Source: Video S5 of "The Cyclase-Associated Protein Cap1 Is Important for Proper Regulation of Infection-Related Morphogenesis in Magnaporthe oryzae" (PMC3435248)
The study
The authors identify proteins associated with the adenylate cyclase Mac1, including Cap1, and use deletion mutants, domain deletions and fluorescent fusions to study Cap1 in growth, appressorium (infection structure) formation and plant infection.

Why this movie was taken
It is the untreated control for a matching movie with cytochalasin A (CytA), an inhibitor of actin elongation. The fungus expresses Cap1 fused to mCherry (red); the exact strain is not stated for this movie, and the related figure calls the tag RFP. In that figure, conidia were incubated on a hydrophobic surface for 16 h before imaging, so the sample should include a conidium and its appressorium. Left panel: red fluorescence. Right panel: apparently the same field as a composite of red fluorescence and DIC. There are 14 frames; the printed clock (HH:MM:SS) runs from 00:00:00 to 00:00:51, about 4 s per frame. Scale bar 5 µm according to the caption.

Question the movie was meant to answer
Where is Cap1-mCherry found in the cells without the inhibitor, and does its distribution change over time?

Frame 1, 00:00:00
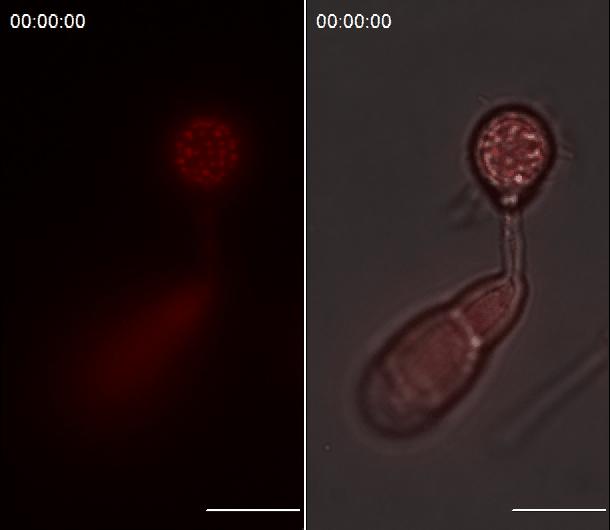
A rice blast conidium has germinated and built an appressorium, the cell the fungus uses to breach the rice leaf. The conidium, divided by septa, connects through a short germ tube to the rounded appressorium, whose dark outline fits a thick, probably melanized wall. In work on this fungus, a hard, hydrophobic surface triggers cAMP signalling through Mac1, and the mature appressorium then builds up glycerol and turgor to drive a penetration peg. Cyclase-associated proteins link these pathways: in other fungi the N-terminal region binds adenylate cyclase and the C-terminal region binds actin monomers, aiding filament turnover.

At this moment Cap1-mCherry is concentrated in the appressorium as dozens of small, separate puncta, over the cell face and around its edge. That arrangement suggests patches at the cell cortex, probably actin patches like those that drive endocytosis, but without an actin marker vesicles remain possible. The germ tube carries only faint signal. The conidium has a diffuse glow without resolved puncta, perhaps cytosolic Cap1, although it lies partly out of focus and autofluorescence could contribute.

With actin elongation uninhibited, the next 51 seconds will test whether these puncta persist, move or turn over, the baseline for judging CytA's effect.

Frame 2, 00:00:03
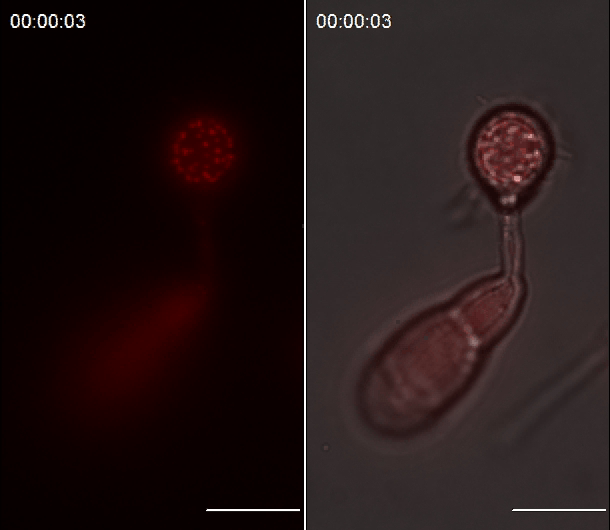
The appressorium keeps Cap1 in many small puncta, and most of them hold their places over these 3 s. Once drift of the whole sample is allowed for, about 60% of the spots have a counterpart at the same site, roughly four times what chance alignment would give. The rest have brightened, faded or shifted slightly, and the balance between face and rim is unchanged. The refractile granule near the appressorium's base and the bodies at its neck also stay in place, so the cytoplasm is not flowing in bulk.

The puncta are therefore probably anchored for at least a few seconds, as patches at the cell cortex would be, while a minority turn over or move. In the mould Aspergillus nidulans, the actin-assembly proteins Arp2/3 and fimbrin stay in an endocytic patch for 12–14 s (PMC12422587), so a 3 s step should catch mostly the same patches. This interval cannot separate movement from assembly and loss. The conidium's diffuse glow shows no clear change, but a very weak Cap1 speck is now visible in the germ tube just below the neck.

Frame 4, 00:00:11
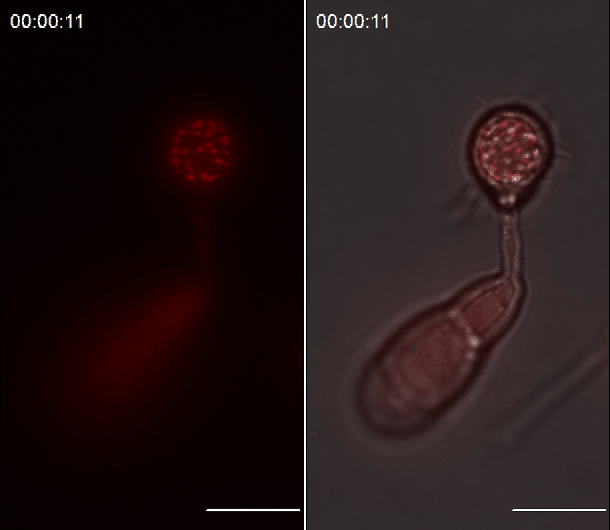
The appressorium holds its population of Cap1 puncta steady while some of them are replaced. Over these 8 s roughly a third of the spots keep a counterpart at the same site, about twice the chance level, so the pattern changes steadily rather than all at once. The spots look dimmer and softer at 7 s and crisp again by 11 s, probably a small focus change that hides some matches. Several now lie close together or look slightly elongated, perhaps neighbouring patches or movement during the exposure.

A steady population with a gradually changing layout would fit actin patches forming and dispersing at similar rates. In other organisms, cyclase-associated protein helps cofilin dismantle filaments and recharges the freed actin monomers (PMC7543520), and in Aspergillus nidulans its loss doubles patch lifetime (PMC12422587), so Cap1 may support such turnover here; mobile vesicles remain possible.

The refractile granules and the neck bodies largely keep their layout, so the Cap1 spots are changing faster than the cell's other contents. The weak germ-tube speck below the neck persists and, by 11 s, has a fainter partner beside it. The conidium still lacks clear puncta apart from very faint specks where it meets the tube.

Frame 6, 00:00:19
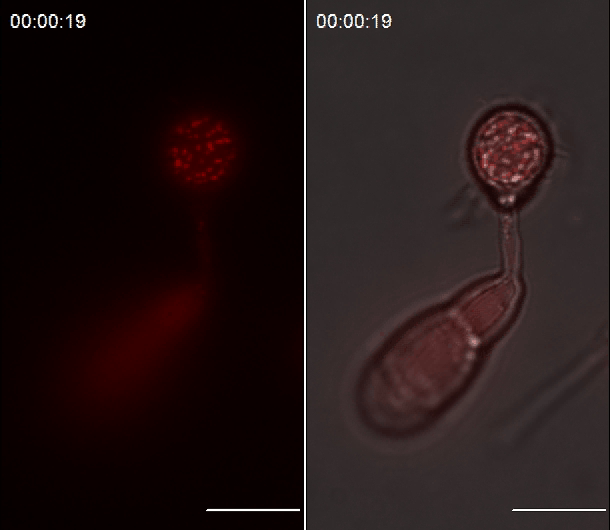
The appressorium remodels its Cap1 puncta piecemeal rather than all at once. About half the spots, including some near the centre and along one flank, hold nearly the same positions for these 8 s, while others around them disappear, brighten or emerge. The group at the neck-side edge has broken up, a cluster on one flank has brightened, and opposite it several spots now form a short streak. Some puncta therefore probably last 8 s or more and stay anchored, as cortical patches would. In yeast, actin patches turn over in roughly 10–20 s (PMC5014199), so a mix of persisting and replaced spots would fit, although small focus shifts could mimic some gains and losses.

The germ tube's weak Cap1 spot just below the neck brightens and is now clearly a close pair, so puncta are not confined to the appressorium. The pair stays in place, giving no evidence of transport. It lies among small refractile granules in the upper tube, so a vesicular body is possible as well as a cortical patch. The conidium remains diffuse except for two weak specks at its tube end.

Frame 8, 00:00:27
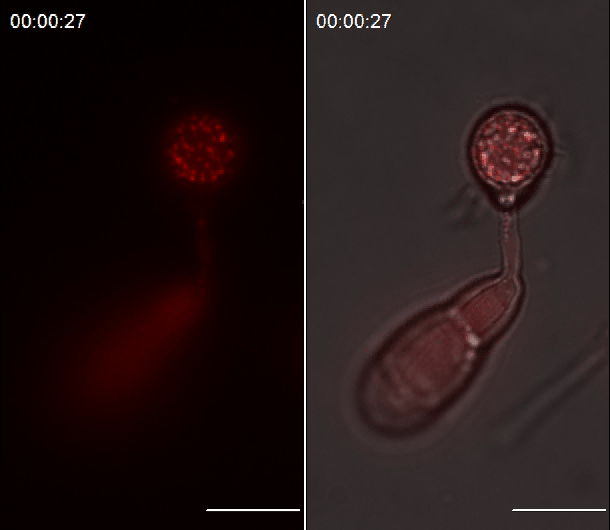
The appressorium keeps replacing Cap1 puncta locally while some sites hold Cap1 for longer. Over these 8 s the neck-side edge refills stepwise with a row of bright spots, reversing its earlier break-up. The short streak on one flank gives way to a compact bright spot, and the cluster on the opposite flank persists but spreads into a chain along the edge. The streak was therefore probably several neighbouring patches, or one caught moving, rather than a lasting cable. Refilling of the same edge suggests that Cap1 is recruited repeatedly to the cortex, as expected if actin patches keep re-forming there, although the puncta are also at their crispest now, so focus may favour some of these gains.

The germ-tube pair is now dominated by one spot, the brightest yet, at the same place, so it looks like an anchored structure rather than a vesicle in transit. Persistence at one site could still mean one long-lived body or successive patches too close to separate. The conidium is no longer wholly diffuse: by 23 s a few weak specks appear in the cell next to the germ tube as its glow rises slightly, and some remain at 27 s. They may be Cap1 patches coming into focus, but autofluorescent bodies are possible.

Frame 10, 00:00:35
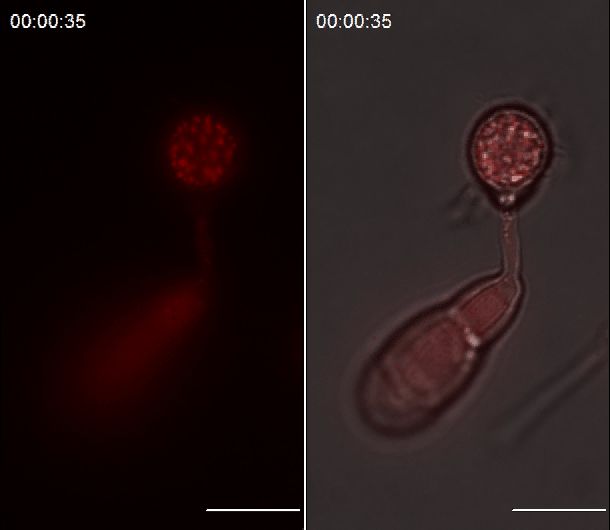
The appressorium continues its local turnover, but a focus drift now begins to blur the view. The compact spot on one flank dims while keeping its place, the neck-side row gives way to a tighter cluster toward one side, and new short, elongated spots appear across the face. About a third of the spots keep their sites over the 8 s. The compact spot was recognisable by 23 s, so this Cap1 assembly has stayed at one place for about 12 s, close to the 12–14 s that branched-actin proteins spend in an endocytic patch in Aspergillus nidulans (PMC12422587).

Many puncta become dimmer and less crisp by 35 s, while the cell's total Cap1 signal does not fall and the conidium grows slightly brighter. That points to a shift in focal plane rather than bleaching or Cap1 leaving the cortex. The germ-tube spot fades into a smear at the same site in the same 4 s, with nothing similar moving away, while weaker specks farther down the tube become clearer. Its fading therefore cannot be read as disassembly. Weak specks in the conidial cell next to the tube hold their places.

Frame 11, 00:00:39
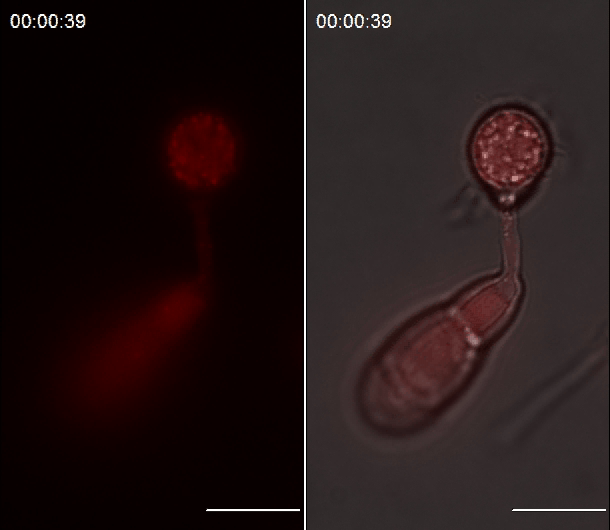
The appressorium's Cap1 now appears as a more even glow with spots resolved mainly near the edge, but this probably reflects a shift in focal plane rather than Cap1 leaving its patches. The cell's total signal hardly changes and its glowing outline widens slightly, while the conidium brightens further and the germ tube glows more evenly. Cap1 released from appressorial patches could raise that cell's cytosolic glow, but would hardly reach a separate, septate conidium so fast, and no signal is seen travelling along the tube.

A focal series of Cap1-GFP appressoria from the same study looks alike: some planes show crisp puncta across the face, others an even disc with puncta only at the rim. If the focus here has moved toward the cell's wider middle, the pattern supports a cortical position, with puncta around the rim and a diffuse interior made of cytosolic Cap1 plus blurred patches above or below. Real disassembly of some patches cannot be excluded. The change continues the softening seen by 35 s, and with the germ-tube spot now lost in the tube's even glow, this frame cannot show whether that spot has dispersed.

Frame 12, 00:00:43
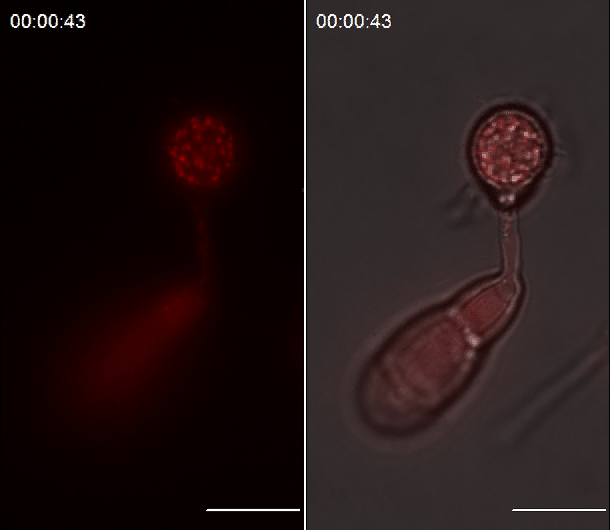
The appressorium again shows its Cap1 as dozens of crisp puncta over the face and rim, so the patch population was almost certainly still there at 39 s and only blurred. About half of the spots now lie where spots lay at 35 s, well above chance, including bright ones on one flank. Rebuilding that many patches at the same sites is unlikely. As the spots sharpen and the space between them darkens, the conidium's glow dims, which fits focus returning to the appressorium's cortex. The bright-field texture changes little, so the focus shift must be small.

The low signal between puncta suggests that much of the even glow at 39 s was out-of-focus patches, so the cytosolic Cap1 pool is probably smaller than that frame implied. Spots that differ from 35 s fit continued turnover over 8 s.

The germ tube's weak spot below the neck reappears at its earlier site, so its loss was at least partly a focus effect. Cap1 signal has now been seen there, on and off, since 3 s. That outlasts a single actin patch as known from other fungi, so this is either a site where patches re-form or a more stable body. Weak specks also persist in the conidial cell beside the tube.

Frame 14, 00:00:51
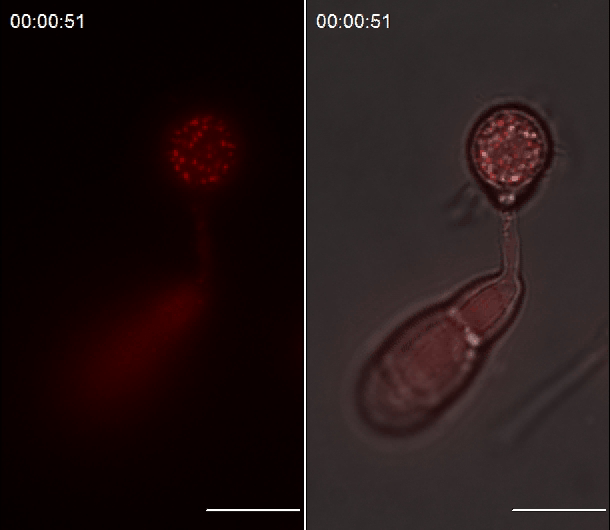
The appressorium ends the movie still rearranging a well-populated array of Cap1 puncta. About a third of the spots keep their sites over these 8 s, including bright ones on one flank, while the neck-side edge is reshuffled and other face spots fade or appear. A slanting row stands out across part of the face by 47 s, and a row remains at 51 s, but both are beaded and no longer than random scatter of this many spots would give. They give no evidence of an actin cable. The spots keep sharpening as the conidium's glow falls further, so focus is still drifting back and explains some of the gains.

Weak Cap1 spots stay put in the germ tube below the neck and where it joins the conidium, with a further one at the neck. Specks in the adjoining conidial cell have kept their places since 23 s. That is longer than an actin patch lasts in other fungi, so they may be stable bodies rather than dynamic patches.

Without CytA, then, Cap1 stays mainly in appressorial puncta whose layout is largely replaced within 12–20 s. This fits dynamic cortical actin patches, but neither actin binding nor a dependence on actin elongation is shown here; the CytA movie must test the latter.

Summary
The germinated conidium has built a rounded, dark-walled appressorium, and Cap1-mCherry is concentrated there in about 30 resolved puncta. In other fungi, cyclase-associated proteins bind adenylate cyclase and help dismantle and recycle actin, so these puncta are probably cortical actin patches, although no actin marker is present. The population persists while its layout is replaced gradually: about two thirds of the spots keep their sites after 4 s, two fifths after 8 s, and few beyond chance after 16–20 s. The neck-side edge loses its group by 19 s and refills by 27 s. A weak germ-tube spot below the neck is present from 3 s, doubles by 15–19 s, is brightest at 23–27 s, blurs at 35–39 s and reappears at the same site at 43 s. Focus drifts from about 23 s, peaks at 39 s, when the appressorium looks evenly lit and the conidium brighter, and returns by 51 s. About half the spots at 43 s lie where spots lay at 35 s, which argues against mass disassembly. Weak specks in the conidial cell beside the tube appear from 23 s and stay put. No Cap1 is seen travelling along the germ tube.

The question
Without CytA, Cap1-mCherry lies mainly in appressorial puncta, with weak fixed spots in the germ tube and a mostly diffuse conidial glow. The movie answers this clearly for the appressorium (0, 11, 27, 51 s), but less so for the conidium, which is partly out of focus and may autofluoresce. Its fine distribution changes over 12–20 s while the overall pattern does not, and the cell's refractile granules rearrange more slowly. How it changes is only partly answered: 4 s sampling in one plane cannot separate movement from assembly and loss, and 35–43 s is confounded by focus. In the matching CytA movie, two appressoria show a nearly even glow with about a quarter of the spot contrast seen here, as expected if the puncta need actin elongation. But the defocused frame at 39 s looks equally smooth, and gain differs, so that comparison needs focal series. This single cell cannot show whether the puncta contain actin. Absolute sizes are also uncertain, because the 5 µm bar would make this conidium about half the length of those in the CytA movie.

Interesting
The pace of replacement resembles endocytic actin patches. In Aspergillus nidulans, Arp2/3 and fimbrin stay in a patch for 12–14 s, and losing cyclase-associated protein doubles patch lifetime (PMC12422587). Cap1 may set turnover here in the same way. Confidence is moderate, because focus drift removes some spots artificially; 1 s imaging with Lifeact in wild type and a cap1 mutant would test it.

The germ-tube and conidial specks stay at fixed sites for 24 s or more, unlike the appressorial puncta. They could be sites of repeated patch formation, Cap1 on stable bodies, or autofluorescence near refractile granules. Confidence in their persistence is moderate, in their identity low; an untagged control and photobleaching of single spots would distinguish these.

No Cap1 ring is evident in the appressorium. In other work on this fungus, F-actin and septins form a ring around the penetration pore (PMC11213810). A Cap1-GFP focal series from the same study also shows puncta rather than an obvious ring, so Cap1 may be absent from it, or the ring may not have formed. Confidence is low; Z-stacks with a septin marker over a time course would help.

